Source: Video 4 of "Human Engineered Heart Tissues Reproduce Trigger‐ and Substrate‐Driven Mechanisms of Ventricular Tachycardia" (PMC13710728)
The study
The authors build small heart tissues from human iPSC-derived cardiomyocytes and primary human ventricular cardiac fibroblasts (3:1) in collagen, held between two silicone pillars. They map voltage and calcium optically to test whether such tissues can model ventricular arrhythmias.

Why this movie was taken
It belongs to the baseline description of tissue without arrhythmia-inducing treatment. Point electrodes stimulate the right side at 3 Hz (cycle length 333 ms); a companion movie uses 1 Hz. Blebbistatin suppresses contraction. Left column: voltage (dye RH-237); right column: calcium (Rhod-2), recorded simultaneously. Top: tissue maps, normalized signal, blue (low) to red (high). Below: normalized traces (0-1) from three circled regions along the shaft, ROI 1 to ROI 3 from left to right. Mapping was at 1000 frames per second, about 22 µm resolution, 37°C; tissues are about 4 mm long. The printed clock runs 0.00-6.66 s but the trace axis spans 0-1000 ms; how they relate is not stated, so the clock may not be real time. The iPSC line is not stated.

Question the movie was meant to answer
How do the voltage and calcium signals behave in space and time across the tissue during 3 Hz pacing, and how do the two compare?

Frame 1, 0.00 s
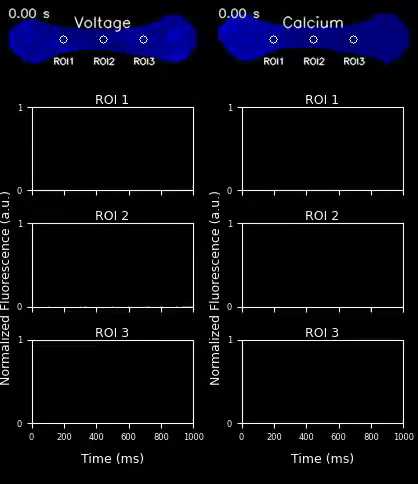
The tissue is a strip of human heart muscle about 4 mm long, its two wide ends wrapped around the pillars and joined by a narrow shaft. Its cardiomyocytes are the excitable cells; the ventricular fibroblasts mixed among them in collagen support and remodel the matrix and, in other preparations, can load myocytes electrically. Normally a stimulus opens sodium channels, and depolarizing current passes from myocyte to myocyte through gap junctions as a wave. In each cell, L-type channels then admit calcium, which triggers further release from the sarcoplasmic reticulum through ryanodine receptors; SERCA and the sodium-calcium exchanger clear it. RH-237 reports the membrane step and Rhod-2 the cytosolic calcium that follows. Blebbistatin blocks myosin, so contraction should not distort either signal.

Pacing the right end every 333 ms tests whether each stimulus captures, whether the wave reaches ROI 3, then 2, then 1, and whether calcium can recover between beats.

At this moment the tissue is between excitations: both signals sit near their minimum from end to end, with no activation front, and the traces have not yet begun. Because the signals are normalized, low means each region's minimum, not necessarily full repolarization or a fully relaxed calcium level. The slightly higher calcium signal in the left end could be residual calcium or uneven baseline.

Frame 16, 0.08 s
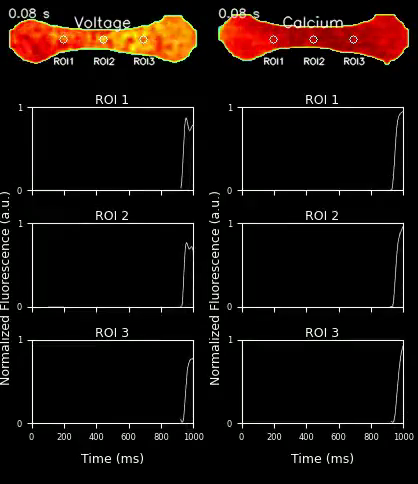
The first stimulus has captured: cardiomyocytes at the paced end depolarize first, and a single wave runs through ROI 3, 2 and 1 to the far end by about 0.06 s, without block. Local current through gap junctions probably carries it. The traces lengthen by about 80 ms over this interval, so clock and trace axis agree, and the front covers the shaft at roughly 0.1 m/s, slow beside adult ventricle.

Calcium follows the same path roughly 10-15 ms later; at 0.05 s the far end is depolarizing while its calcium is still low. That lag fits L-type entry triggering sarcoplasmic release, plus dye kinetics. By 0.08 s voltage has settled near 0.7-0.8, a probable early plateau, while calcium nears its peak. The small voltage notch in two traces could be early repolarization or noise.

The trace labelled ROI 1 rises first, opposite to the maps, so the trace labels are probably reversed.

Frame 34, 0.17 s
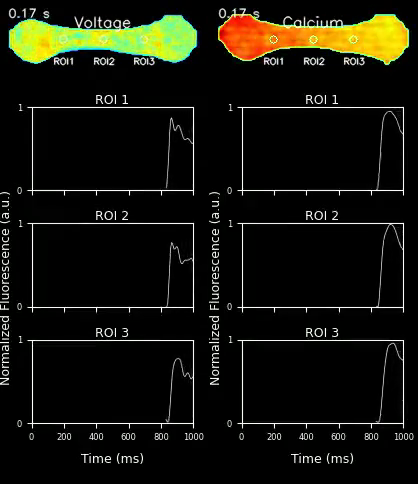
The cardiomyocytes are now in a sloping plateau and have begun to clear calcium. Voltage in all three regions drops to about 0.55-0.6 by 0.11-0.14 s and then falls more slowly. The 0.7-0.8 level I called an early plateau was therefore not stable. Slower decline suggests that L-type inward current nearly balances outward potassium current. The small ripples differ between regions, so they are probably noise.

Calcium peaks at about 0.09-0.11 s, after the voltage peak, then falls to roughly 0.7-0.75 while the membrane is still well depolarized. Release has probably shut down as SERCA refills the sarcoplasmic reticulum, with the sodium-calcium exchanger helping.

Calcium recovery starts at the paced end and lags at the far end, much as activation did; the voltage gradient is similar but patchier. The ROI 1 calcium trace falls furthest, again suggesting reversed trace labels. Neither signal is near baseline, with about half the 333 ms cycle left.

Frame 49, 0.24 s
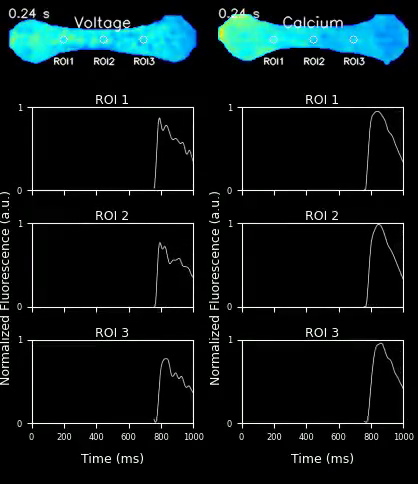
The cardiomyocytes have left the sloping plateau and are repolarizing while they continue to clear calcium. Voltage falls in all three regions from about 0.55 to 0.36, with no abrupt break, so outward potassium current, probably through delayed rectifiers such as IKr, is gradually overtaking the waning L-type current. The paced end is now most repolarized and the far half least, so recovery broadly follows activation order.

Calcium falls faster, from about 0.7-0.75 to 0.34-0.43, consistent with continued SERCA uptake and exchanger extrusion; the exchanger's inward current could slow repolarization. The two normalized levels now nearly match, but they come from different dyes, so this does not mean equal recovery. Calcium is about 0.28 at the paced end, 0.42 in the far end and near 0.5 at its extreme rim. Counted from its own local rise, however, calcium takes about as long to fall in the far end as elsewhere (210-220 ms to the 0.3 level), so later activation accounts for nearly all of the gradient and slower clearance need not be assumed.

With roughly 100 ms before the next stimulus, both processes are still unfinished.

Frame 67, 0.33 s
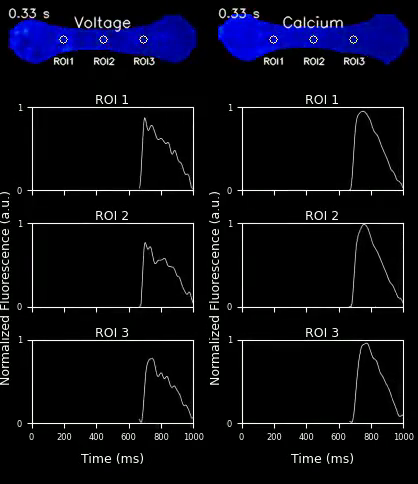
The cardiomyocytes finish repolarizing and clear most of their calcium just as the next stimulus falls due. Voltage falls from about 0.36 to 0.02-0.06, somewhat faster than before, as expected if the inward rectifier IK1 joins the delayed rectifiers late in repolarization, though IK1 is often weak in iPSC-derived cells. The brief shoulders near 0.2 differ in timing between regions, so they are probably noise, not afterdepolarizations.

Calcium falls from 0.34-0.43 to roughly 0.03-0.09, slowing near the bottom as SERCA and the exchanger have less calcium to remove. Both signals remain slightly higher at the far end, the last to activate, so recovery keeps following activation order.

Neither signal shows a clear flat resting phase: this beat fills almost the entire 333 ms cycle, leaving little diastole. Sodium channels have probably recovered enough to fire again, but no second front has appeared. Normalization hides whether diastolic calcium is raised at this rate.

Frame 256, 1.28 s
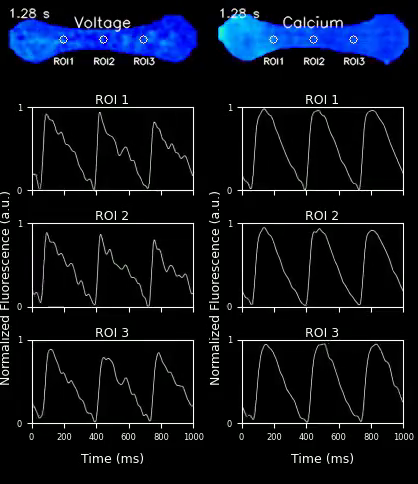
The tissue has followed the pacing one-to-one: three more excitations since the first, the latest now in late recovery with about 50 ms before the next stimulus. Upstrokes stay about 333 ms apart. At 1.04 s the fourth wave crosses from the paced end with calcium behind voltage, as in the first beat, so sodium channels and gap-junction coupling are probably recovering enough to support steady conduction.

Calcium peaks at about 0.92-0.98 and returns near its minimum each time. Uptake and extrusion therefore seem to balance entry and release, without visible accumulation or alternans, although normalization hides absolute diastolic calcium. Voltage peaks vary without a consistent alternation across regions.

One mid-repolarization hump in the third beat appears almost simultaneously in all three voltage traces, so not all ripples are regionally independent as I suggested. With no propagation or matching calcium rise, shared noise is likelier than an afterdepolarization. Recovery still lags at the far end, and the tissue still has almost no flat diastole.

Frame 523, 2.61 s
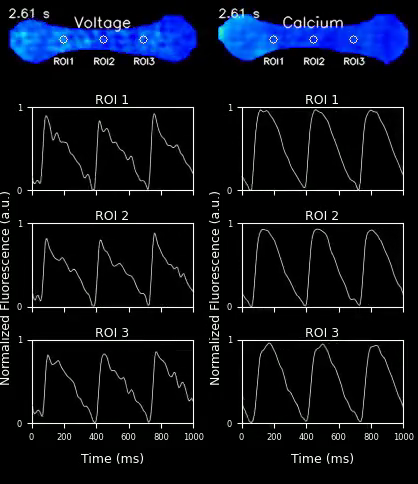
The tissue has reached a steady rhythm: four more paced beats bring the total to eight, with none dropped or added, and both signals return to nearly the same late-recovery level as four beats earlier, about 0.2. The cardiomyocytes therefore seem to regain enough excitability and reload enough calcium within each 333 ms cycle. The eighth wave again starts at the paced end and crosses once, with calcium trailing voltage; by 2.45 s calcium is high throughout while voltage is already falling.

Calcium peaks barely vary within each region, and voltage peaks show no long-short or large-small pattern, so visible alternans remains absent. The large shared mid-repolarization hump has not recurred, but smaller ripples have. One near 2.24 s reaches all three regions at the same moment, with no front and no calcium rise, as expected of noise shared by the voltage recording and not of an afterdepolarization, which should spread or raise calcium.

The trace labelled ROI 3 climbs quickly to about 0.85, then more slowly to its calcium peak. If the labels are reversed, this is the late-activating end. Less synchronous release could explain it, since iPSC-derived cardiomyocytes usually lack organized T-tubules [PMC10060306]. Voltage also tends to rise more slowly there, though, so slower local activation, or a tilted front averaged within the region, could contribute.

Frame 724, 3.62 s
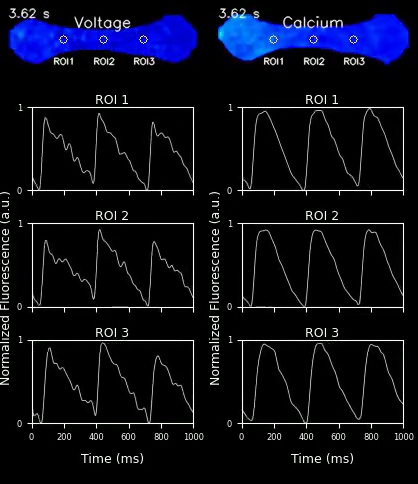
The tissue keeps following the stimulus one-to-one, reaching eleven excitations. The latest wave again starts at the paced end and crosses once; at 3.38 s the far end is depolarizing while its calcium is still low. By 3.62 s voltage is near 0.1, with calcium slightly higher, especially at the far end, as expected if uptake and extrusion finish after repolarization.

Voltage is less uniform than before. Over the last six beats its peaks in ROI 1 and 2 run high-low-high-low, contrary to my last note, but ROI 3 does not follow. The ninth beat also has a slow tail near 0.25 and its signal falls only to about 0.1 in all regions. Calcium peaks do not alternate and calcium still falls fully after that beat, so shared optical noise seems likelier than true alternans or incomplete repolarization.

ROI 3 calcium now climbs to its peak with little of the earlier two-step rise, weakening my suggestion of persistently less synchronous release there.

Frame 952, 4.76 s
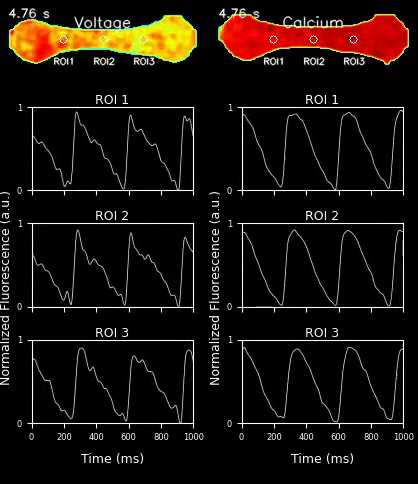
The tissue still responds one-to-one: four more paced beats make fifteen, about 333 ms apart. Both signals are near minimum at 4.67 s; by 4.71 s a single wave has crossed most of the tissue, with calcium behind voltage and the far end not yet fully activated. By 4.76 s calcium is near its peak throughout, while voltage is already falling from its peak, latest at the far end. Excitability, coupling and calcium cycling therefore seem to recover as well as in the first beats.

The high-low voltage pattern in ROI 1 and 2 has not continued: their last four peaks decline slightly. ROI 3 now varies low-high-low-high instead, but calcium peaks stay near 0.9-0.96 everywhere, so optical noise remains likelier than alternans.

A small voltage bump, to about 0.2 in ROI 2 and 0.1 in ROI 1, precedes the thirteenth upstroke by roughly 30 ms. Calcium keeps falling through it, the surrounding tissue stays near baseline, and the thirteenth wave then starts on time at the paced end. A delayed afterdepolarization, normally driven by calcium release, is therefore unlikely.

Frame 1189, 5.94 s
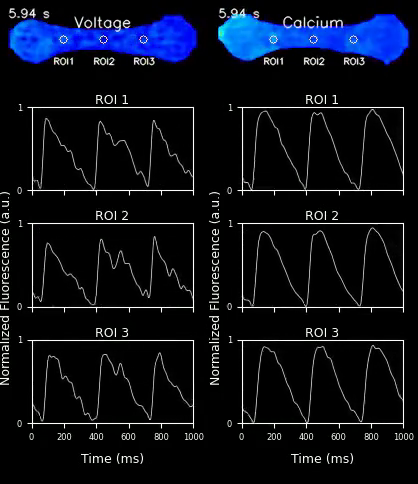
The tissue still captures every stimulus: three more beats bring the total to eighteen, about 333 ms apart. Both signals are near minimum everywhere at 5.66 s; by 5.69 s the eighteenth wave is partway along the shaft from the paced end, with calcium behind it. By 5.94 s the cardiomyocytes are in late recovery, and calcium is still highest at the far end, as in earlier beats. Excitability, coupling and calcium reuptake therefore appear stable.

The mid-repolarization voltage hump has recurred, correcting my impression that it was isolated. In beat seventeen all three regions show it at nearly the same time, about 5.49 s, most clearly in ROI 2. An early afterdepolarization, often driven by L-type reactivation, could look like this, but calcium keeps falling, no extra wave follows, and the next beat is on time. Shared optical noise remains likelier, though not proven.

ROI 3's alternating voltage peaks have not continued, and calcium peaks remain steady, so evidence for alternans is still lacking.

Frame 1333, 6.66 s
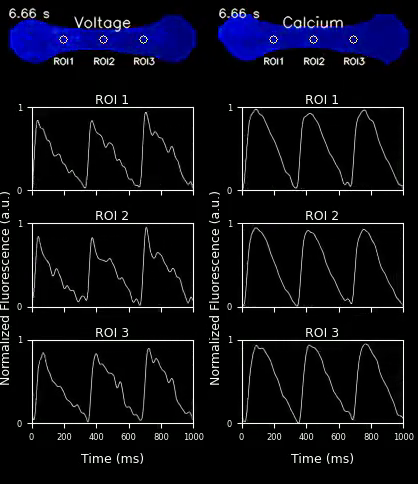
The tissue completes its run of one-to-one capture: two more beats bring the total to twenty, about 333 ms apart, and it ends near minimum just as the next stimulus falls due. In the twentieth, the wave again crosses once from the paced end; at 6.38 s the far end is still activating and its calcium lags further. By 6.45 s voltage is falling while calcium stays high, and calcium clears last at the far end. Conduction and calcium cycling therefore look stable at this rate, with almost no diastole.

The twentieth voltage peak is higher in all regions (0.90-0.95, against about 0.84), but calcium peaks do not grow, so this is probably optical variation. Mid-repolarization bumps recur near 6.52 s while calcium keeps falling.

A tiny calcium bump precedes that upstroke in ROI 1 and 2, with a small voltage bump in ROI 2. Spontaneous sarcoplasmic release could do this, but it is near noise and triggers no extra wave. I see no sustained alternans or arrhythmia.

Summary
This strip of human cardiomyocytes and fibroblasts conducts each paced excitation as one wave, probably through gap junctions. Depolarization then raises cytosolic calcium, by L-type entry and sarcoplasmic release according to other work. The paced end depolarizes almost together; the wave then runs along the shaft at about 0.11 m/s and slows to about 0.05 m/s in the far end, crossing by about 0.06 s. Calcium follows about 11 ms behind in every region. Voltage peaks early and slopes down without a stable plateau. Calcium makes a rounded peak at 0.09-0.11 s, then falls as SERCA and the exchanger presumably clear it. By 0.24 s both signals are near 0.3-0.4, with recovery most advanced at the paced end; by 0.33 s both are near minimum, just as the next stimulus falls due. The tissue repeats this twenty times by 6.66 s, about 333 ms apart. Calcium peaks stay steady; voltage peaks vary without sustained alternation. I saw no block, reentry or extra propagated beat.

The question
During 3 Hz pacing, voltage and calcium travel together, one-to-one, from the paced end to the far end. Calcium starts later, peaks later and more roundly, and clears last at the far end, chiefly because it rose last there. The constant lag suggests that calcium is triggered locally by the passing depolarization. In the traces both last about 175-180 ms at half their peaks, and both nearly fill the cycle, leaving little diastole. Frames at 0.05-0.08 s show the lag, 0.24 s the recovery gradient, 4.76 s calcium still near peak while voltage falls, and 1.28-6.66 s the stable rhythm. In the companion 1 Hz movie both signals last longer and a resting phase appears; voltage holds a plateau and at half level lasts about 360-385 ms, outlasting calcium at 280-300 ms.

The movie answers clearly for sequence and rhythm, but only partly for the comparison. Normalization hides absolute calcium and membrane potential, voltage noise blurs duration, and trace labels are reversed relative to the maps.

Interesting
1. The wave takes about 15 ms between the outer two regions here but only 6-7 ms at 1 Hz, in voltage and calcium alike. Sodium channels may recover incompletely when diastole almost disappears. Confidence is moderate: there is one recording per rate, and I cannot confirm they share a tissue. Pace stepwise from 1 to 3 Hz and record resting potential and upstroke velocity by microelectrode.

2. Conduction halves in speed where the narrow shaft opens into the far end. Fronts emerging from narrow strands can slow because few cells must excite many [PMC3817246]; poorer alignment or fibroblast loading are alternatives. Confidence is moderate for the slowing, low for the cause. The slower rise and rounder voltage peak in the trace labelled ROI 3 may belong to the same effect. Pace the opposite end, vary geometry and stain connexin 43.

3. Mid-repolarization voltage humps recur, near 5.49 s and 6.52 s for example, without a calcium rise. Such ripples coincide across regions, whereas the wave needs about 15 ms to pass them, and at 1 Hz voltage can drift at rest without calcium. Shared optical noise is therefore likelier than early afterdepolarizations; confidence is moderate. Record unpaced controls, use ratiometric voltage imaging or microelectrodes, and test L-type block.

